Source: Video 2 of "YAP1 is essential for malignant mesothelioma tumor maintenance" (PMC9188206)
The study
The authors use human MSTO-211H pleural mesothelioma cells, which carry a Hippo pathway deletion, and lower YAP1 activity with doxycycline-inducible constructs or a TEAD inhibitor, in culture and in mouse xenografts.

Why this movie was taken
It belongs to the culture tests of MSTO-211H-SH-YAP1 cells, in which doxycycline switches on an shRNA against YAP1. The supplement lists one video without doxycycline and one with it added; this file is most likely the one with doxycycline, but no label in the frames states the treatment. A single field is filmed on an Incucyte live-cell imager: cells in grey, with green from a CellEvent reagent reporting activated caspase-3/7, a marker of apoptosis. The methods give one scan every 2 h. The printed clock runs from day 0 to day 6, although the supplement says day 0 to 5. Scale bar 300 µm; field 1.70 x 1.27 mm.

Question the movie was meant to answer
Do the number, shape and caspase-3/7 signal of these cells change over several days when the YAP1 shRNA is induced, and if so, when?

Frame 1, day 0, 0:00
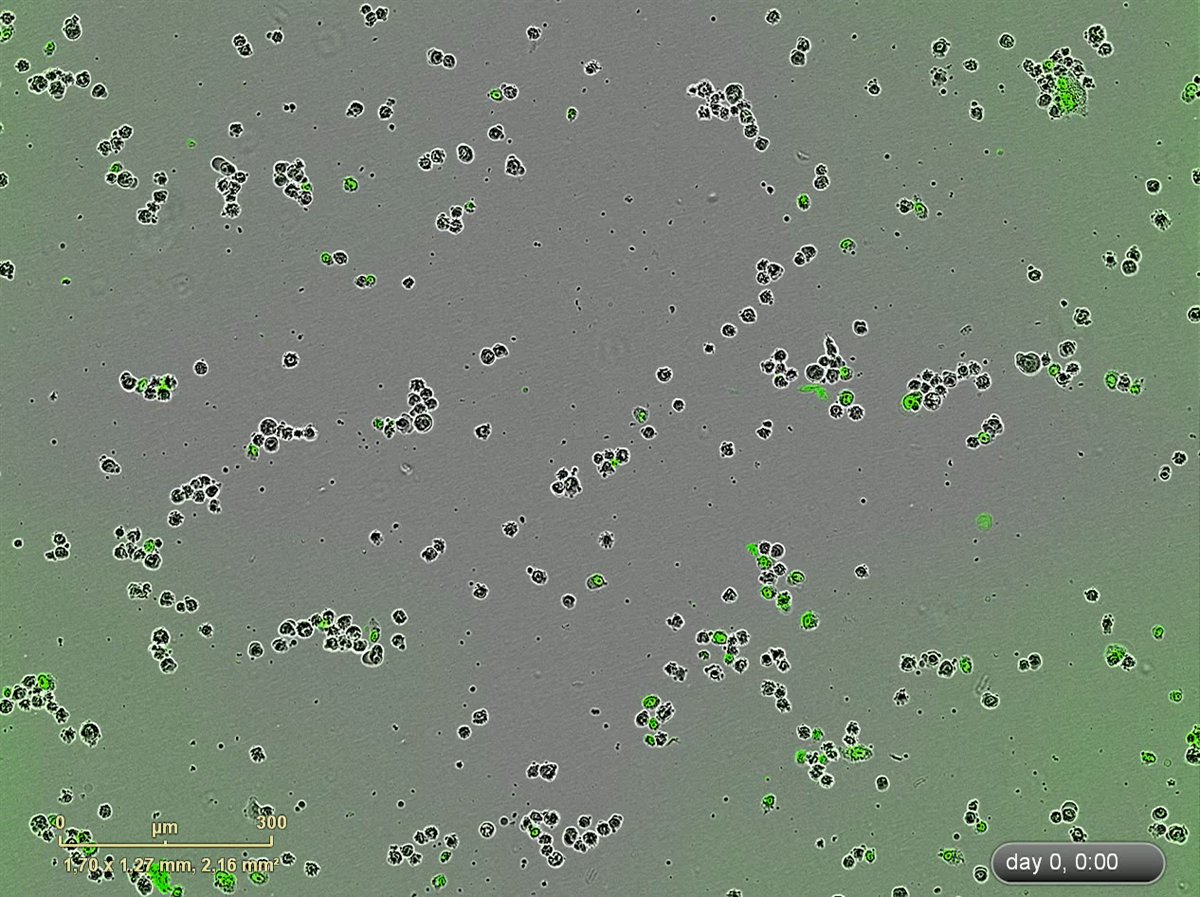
These are MSTO-211H mesothelioma cells, whose Hippo pathway is damaged. Normally Hippo kinases phosphorylate YAP1 and keep it out of the nucleus. When this brake fails, YAP1 tends to stay nuclear and works with TEAD factors to drive genes for proliferation, survival, adhesion and the cytoskeleton. If doxycycline is present, as is likely, the shRNA should destroy YAP1 mRNA, and the protein should then fall as existing copies turn over, probably over a day or more. The test is whether the cells still spread, multiply and avoid apoptosis as YAP1 runs down.

At time zero the cells look newly plated: nearly all are round, single or in small clumps, with wide bare substrate between them. Many have knobbly or spiky margins, probably blebs or short protrusions made as they begin to attach, but almost none has flattened or elongated.

A minority already carry the caspase-3/7 signal, some as ragged, broken-up bodies. This is too early to credit to YAP1 loss if induction has only just begun; detachment and replating stress, or dead cells carried over, are likelier. It sets the baseline for later apoptosis. The diffuse glow toward the field edges is background, so only signal confined to cells counts.

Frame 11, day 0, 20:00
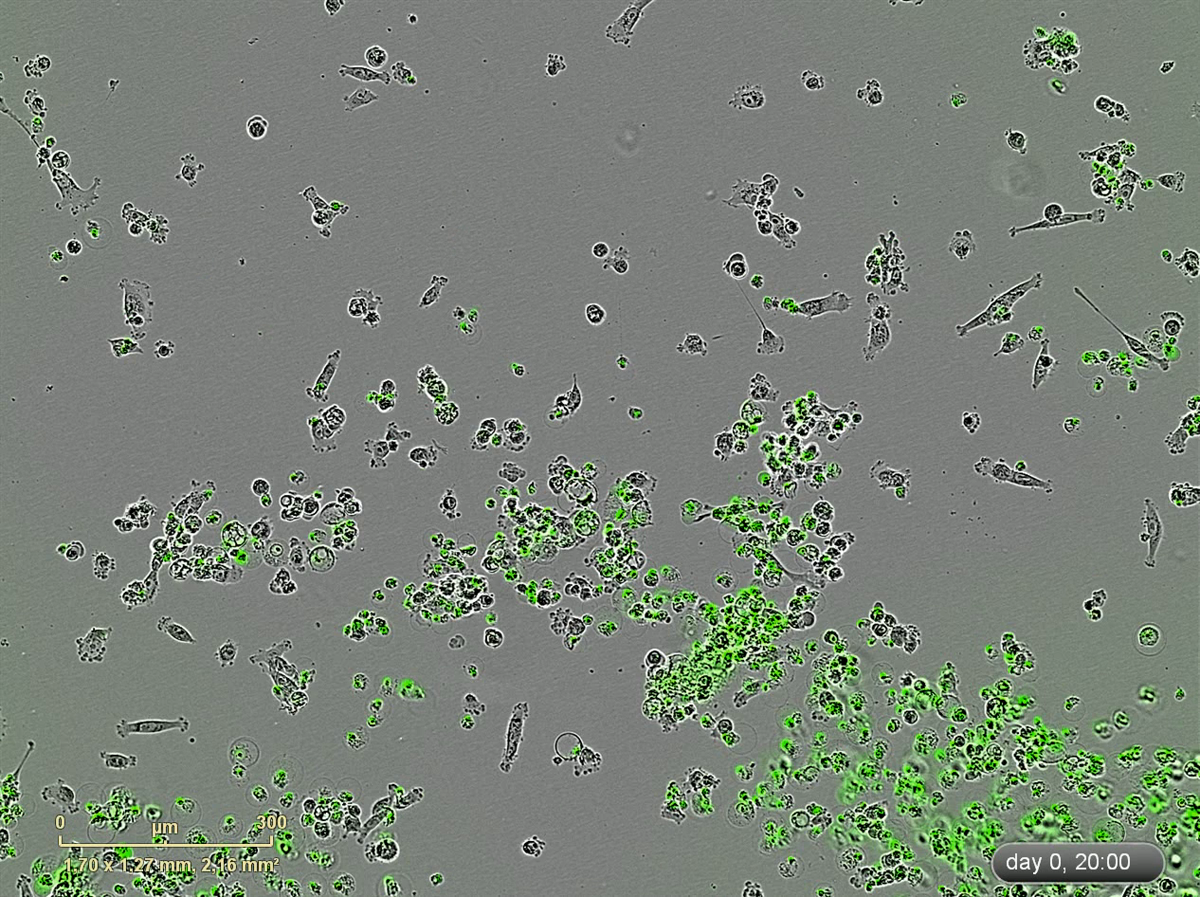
The population is splitting into cells that attach and cells that fail to. By 10 h some have flattened, and by 20 h scattered spindle or bipolar cells with long processes lie on the open substrate, mostly without caspase-3/7 signal. Their integrin adhesions and actin cytoskeleton can evidently still drive spreading, so any YAP1 loss has not yet abolished it.

The other cells stay round and gather in loose heaps, where caspase-positive bodies become much more numerous, especially after 10 h. Several have swollen into thin-walled balloons, probably membranes failing late in death. Poor anchorage may be killing them (anoikis), with falling YAP1 a possible contributor, but replating damage remains plausible.

Much of this material drifted in: a large caspase-positive clump appeared by 4 h, then shifted and loosened, and some later bodies float out of focus. The rise therefore mixes new apoptosis with imported dead cells, which makes the time-zero count a weaker baseline than I suggested, and the crowding is not evidence of proliferation.

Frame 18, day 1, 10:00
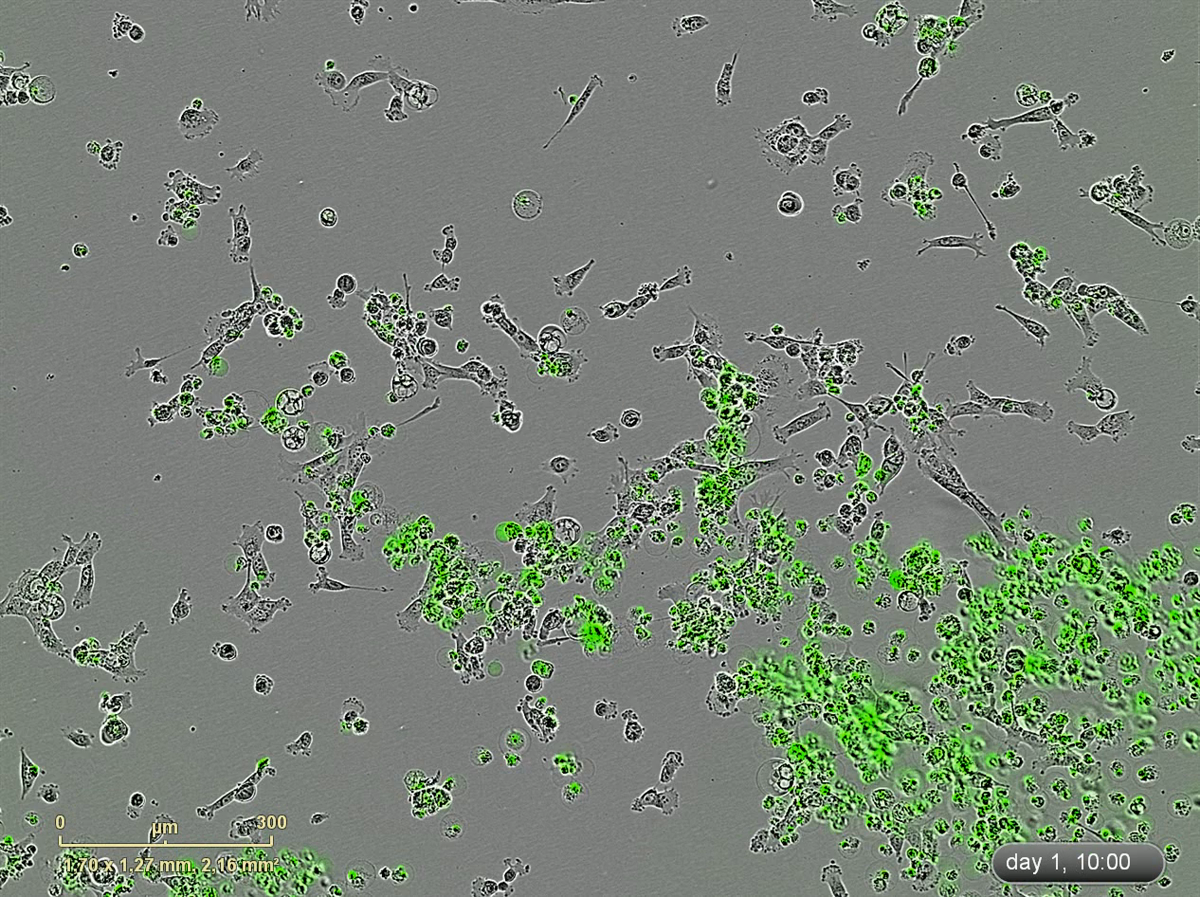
The surviving cells keep strengthening their hold on the substrate while the dead fraction accumulates beside them. Between 20 and 34 h, more cells flatten into spindle or broad shapes with ruffled edges and long processes, including around the central heaps, so being round at 20 h did not always mean failed attachment, as I implied. Spread cells change shape and position between scans and touch in short chains, probably through active actin remodelling and migration. Most lack caspase-3/7 signal, though positive bodies cling to many of them. If YAP1 is falling by now, enough adhesion and cytoskeletal function remains for spreading.

The caspase-positive mass grows denser and extends further over bare substrate. It is mostly round or fragmented bodies, many lying above the focal plane, and clumps shift or vanish within hours. Ongoing apoptosis probably contributes, but drifting dead cells still inflate the signal. The open substrate alone says little about growth: cells clear of caspase-3/7 signal expand from about 14 to 18% of the field, partly by spreading, and in the untreated companion movie they go from 17 to 25%, with substrate also still open.

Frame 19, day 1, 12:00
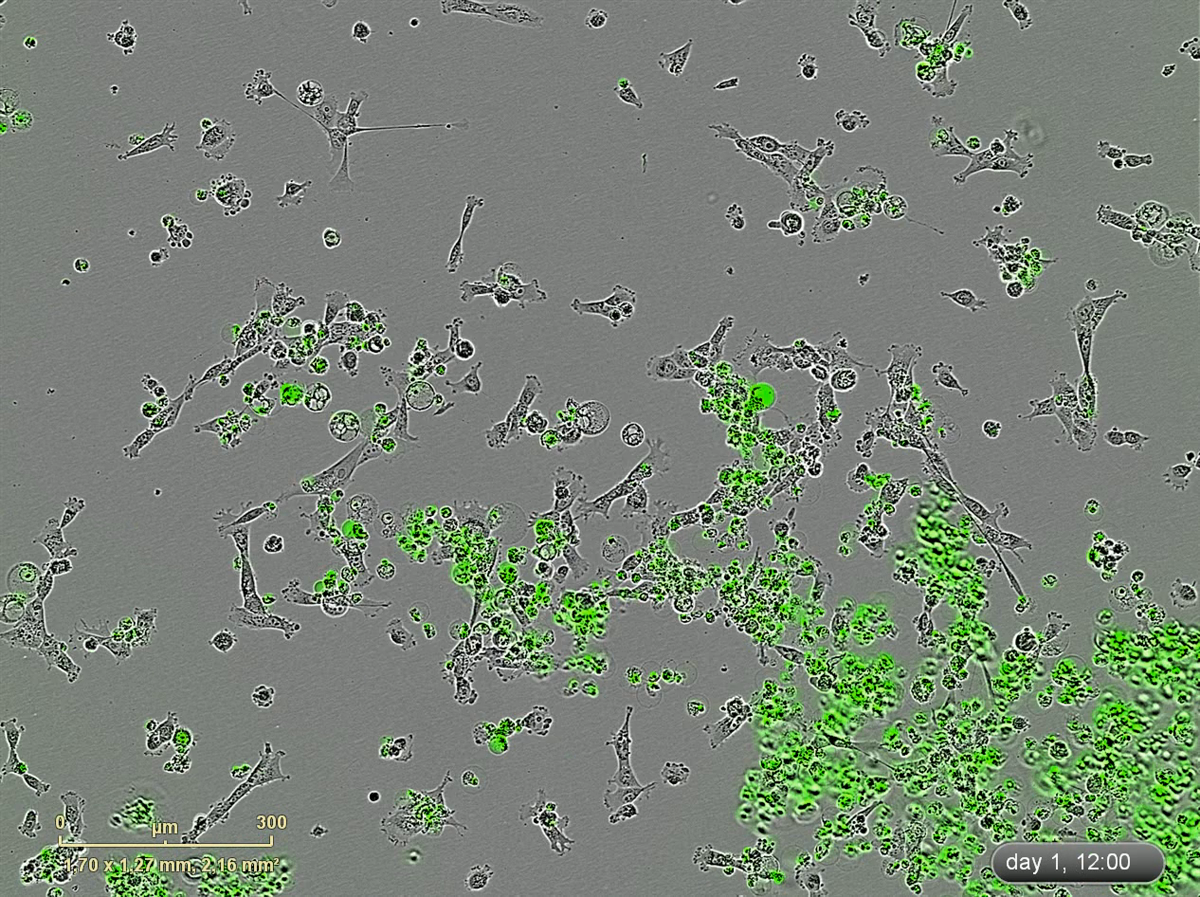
The attached cells remain motile and keep remodelling their shape, while the dead material beside them mostly just moves. Within two hours, many spread cells have changed outline or position too much to match individually. One group near the upper left now has a branched form with a hair-thin process well over 100 µm long, and the chain beside the dead mass ends in a similar fine process. Such extensions probably come from protrusion at one end, or from a tail left stretched as the cell body pulls away. Either needs working actin and adhesions, so YAP1 loss, if under way, has not stopped them.

The caspase-positive mass has broken into separate rafts: bare substrate opens where positive bodies lay, and a blurred tongue now sits against the spindle chain. Loose, unattached corpses would move this way, so the shift is not a new wave of apoptosis. Spread cells with fine processes are visible among the rafts, so that region is not entirely dead. Two hours shows no clear change in cell number.

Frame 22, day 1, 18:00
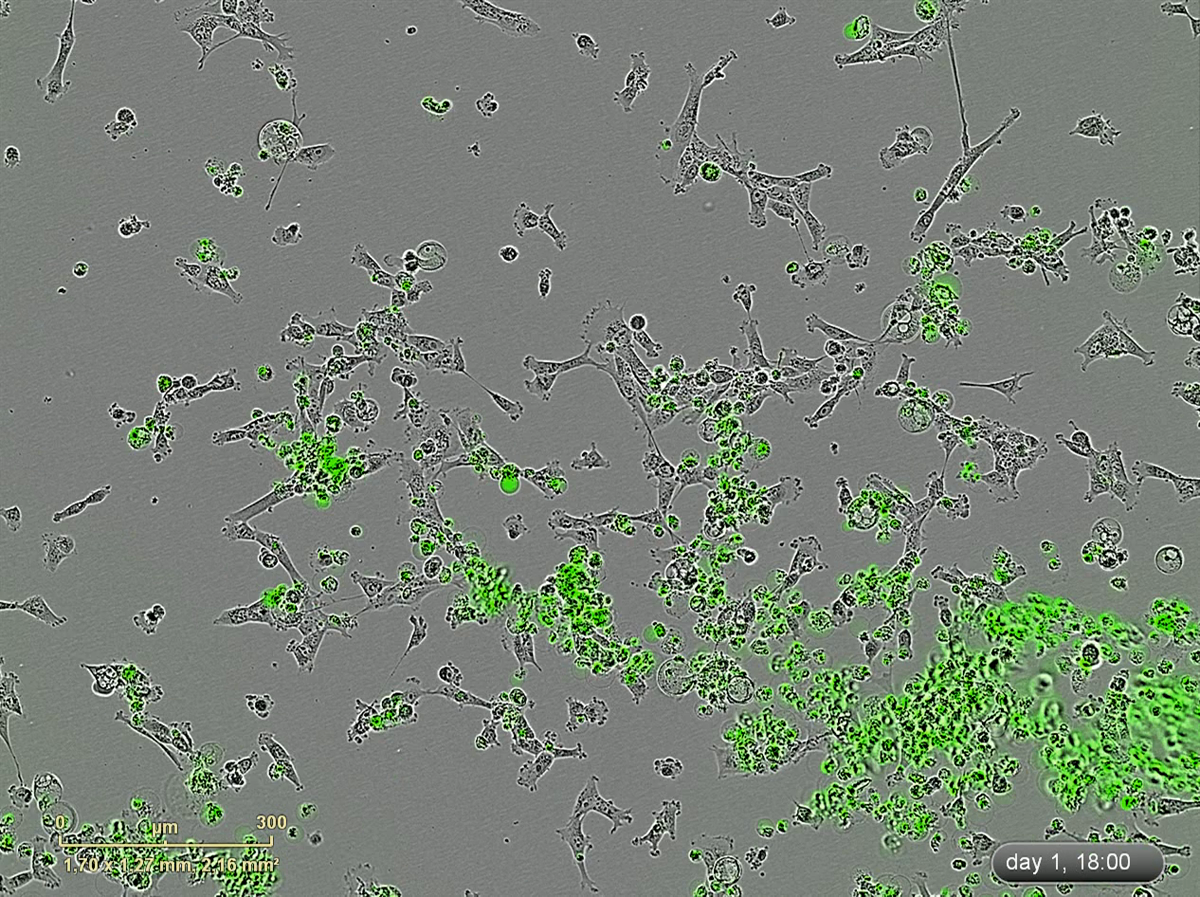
The attached survivors are linking into multicellular strands while death continues around them. Over six hours, spread cells in the upper centre and around the central heaps make broader contacts and branched chains, mostly without caspase-3/7 signal. Migration and further spreading could account for this; no division is clearly resolved, so it does not establish growth. Near the upper right, a process of nearly 180 µm comes to bridge a cell group and a spindle cell, probably a tail drawn out as they separate. The earlier branched group's fine process is gone by 14:00, so these extensions are dynamic.

A large, weakly caspase-positive balloon appears beside that group's remaining spindle cell. Elsewhere, swollen bodies filled with reporter are bright in one scan and hard to find in the next, perhaps because failing membranes release it, or because they drift. Some apoptosis is therefore probably recent, but the main dead mass mostly rearranges again. YAP1 loss, if under way, has not stopped motility.

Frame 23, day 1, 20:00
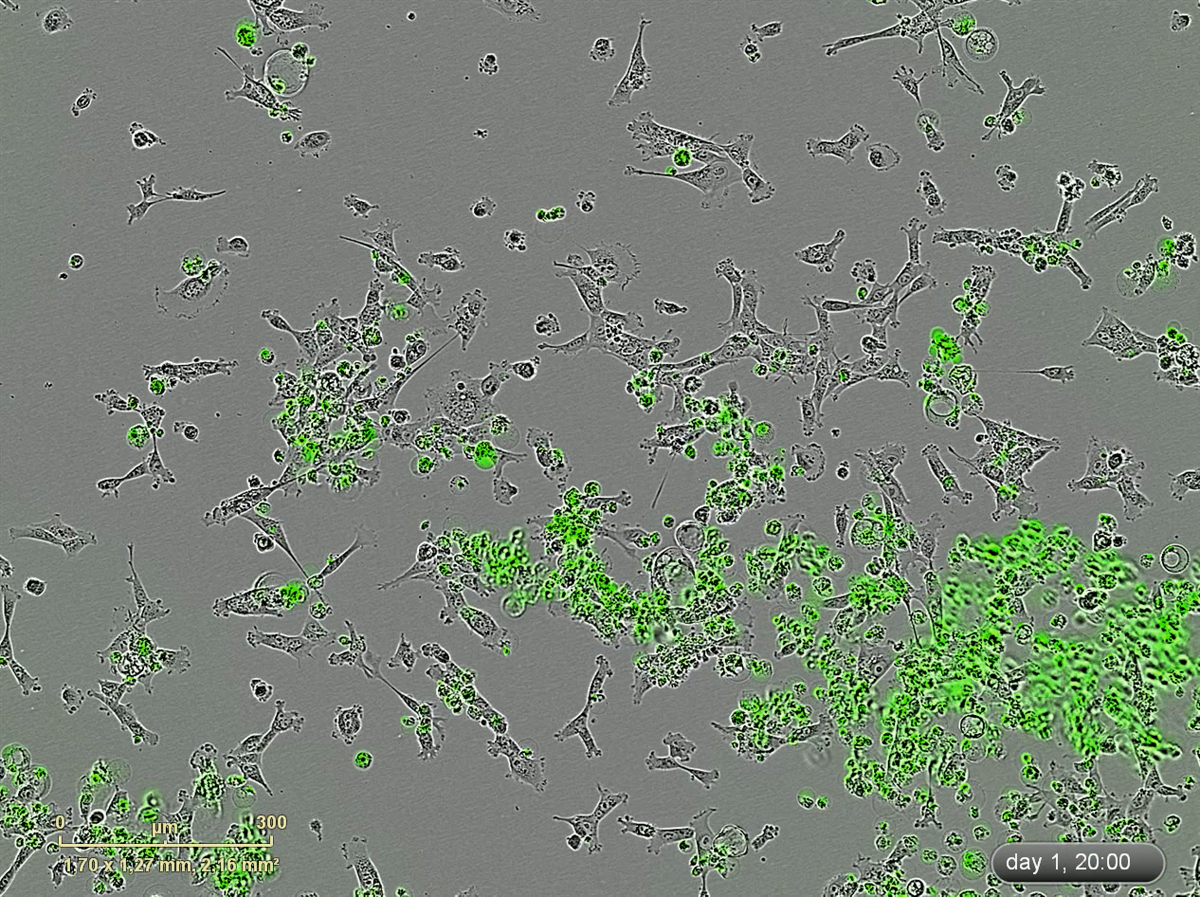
The attached cells make and break contacts within hours, so "linking into strands" made the chains I described sound too stable. The chain above the main dead mass has come apart into separate spindle cells and a cluster pulled into sharp corners, while another network remains across the upper centre. The nearly 180 µm bridge near the upper right is gone, probably snapped or retracted. Underneath, actin protrusion and myosin-driven pulling are probably competing with cell-cell adhesion that is too weak to hold the chains together; low density may contribute as much as any YAP1 loss.

Caspase-positive bodies now cover a gap that was open inside the dead mass. Many are blurred above the focal plane, so drift explains most of this better than a burst of apoptosis. Within the mass, a broad cell with a clear nucleus and no obvious caspase-3/7 signal remains spread, so viable cells persist beneath or between the corpses. Net growth is not evident.

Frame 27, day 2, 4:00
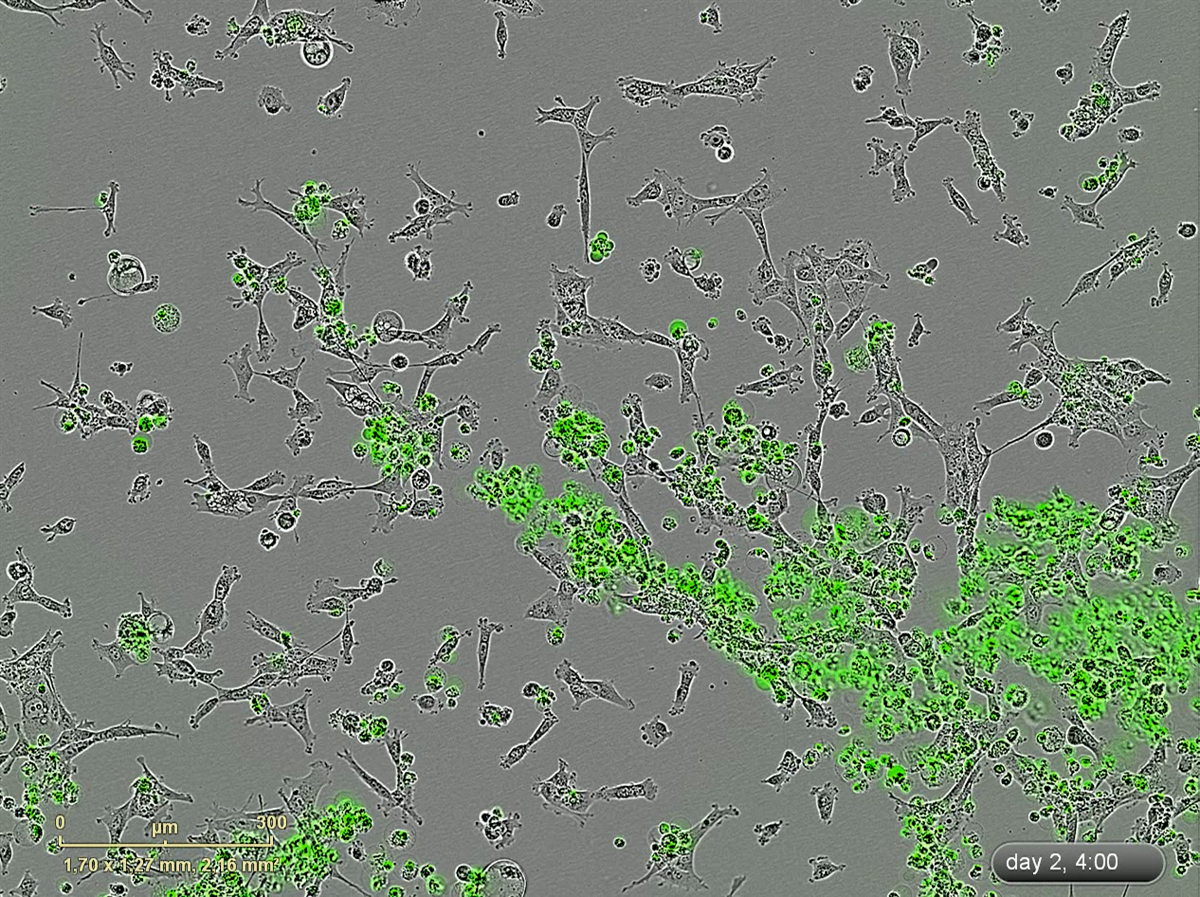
The attached cells are holding together longer and gathering into larger groups, so I overstated it when I called their adhesion too weak to hold chains. Beside the main dead mass, a Y-shaped strand formed by 22:00 and kept its branched form for about four hours. By 4:00 its stem had broadened into a taut column, while its right arm had thinned to a bridge leading to a compact, flat island. Actomyosin tension carried across cell-cell contacts probably drives this gathering.

In the left-central heap, caspase-positive bodies have shrunk back to a smaller clump, and spread cells without obvious signal now fan out around it. Corpses drifting off and survivors migrating could both explain this.

The dead mass has reshaped into a continuous band without a clear surge in caspase-3/7 signal. Attached cells look somewhat more numerous, but no division is resolved. Any YAP1 loss has not visibly stopped spreading or contact formation by 52 h.

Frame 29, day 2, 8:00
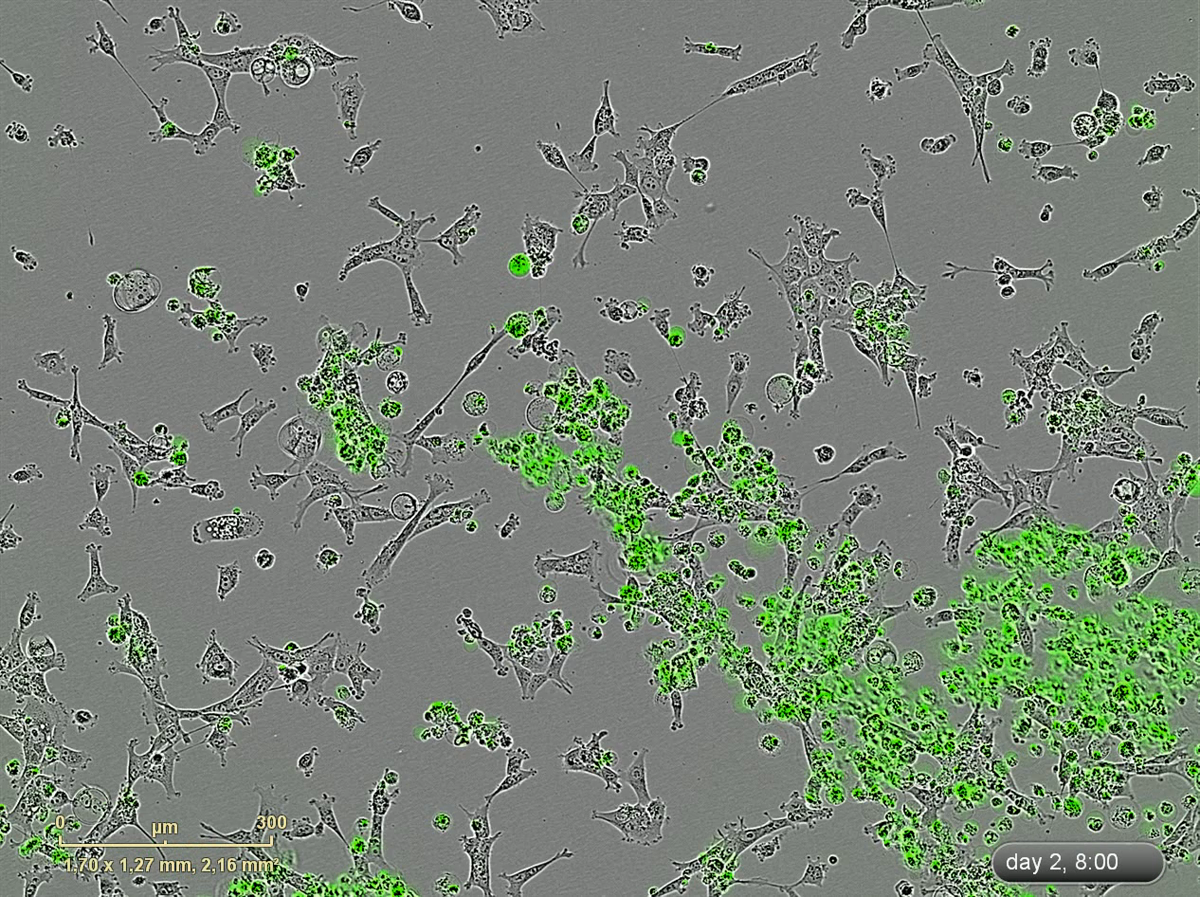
The attached cells are pulling their groups apart and rebuilding them, so my reading of the taut column as lasting consolidation was premature. By 6:00 its stem had narrowed to spindle cells and its bridge to the flat island was gone. By 8:00 short, ragged cells stood there, while the island had loosened into pointed arms and spread cells filled much of the gap. In the upper centre, a strand joined at 6:00 thinned to a thread. Contractile pulling probably outcompetes young cell-cell contacts, while fresh protrusions make new ones.

Some cells are probably dividing. At 6:00 smooth, phase-bright round cells without caspase-3/7 signal stand beside the column and at the edge of the upper-central group, where extended cells lay at 4:00, and they are gone by 8:00. That brief rounding looks like mitosis and also occurs in the untreated movie, but two-hour scans do not resolve the daughters.

Death continues alongside: at 6:00 a balloon more than 80 µm across, with a shrunken dark core and little signal, lay against the dead mass, and it was gone by 8:00, burst or drifted off.

At 56 h cells clear of caspase-3/7 signal cover about 27% of the field, nearly twice the share at 20 h but no more than at 52 h. Untreated cells cover about 45%, so net growth is real but lagging, as YAP1 loss would predict.

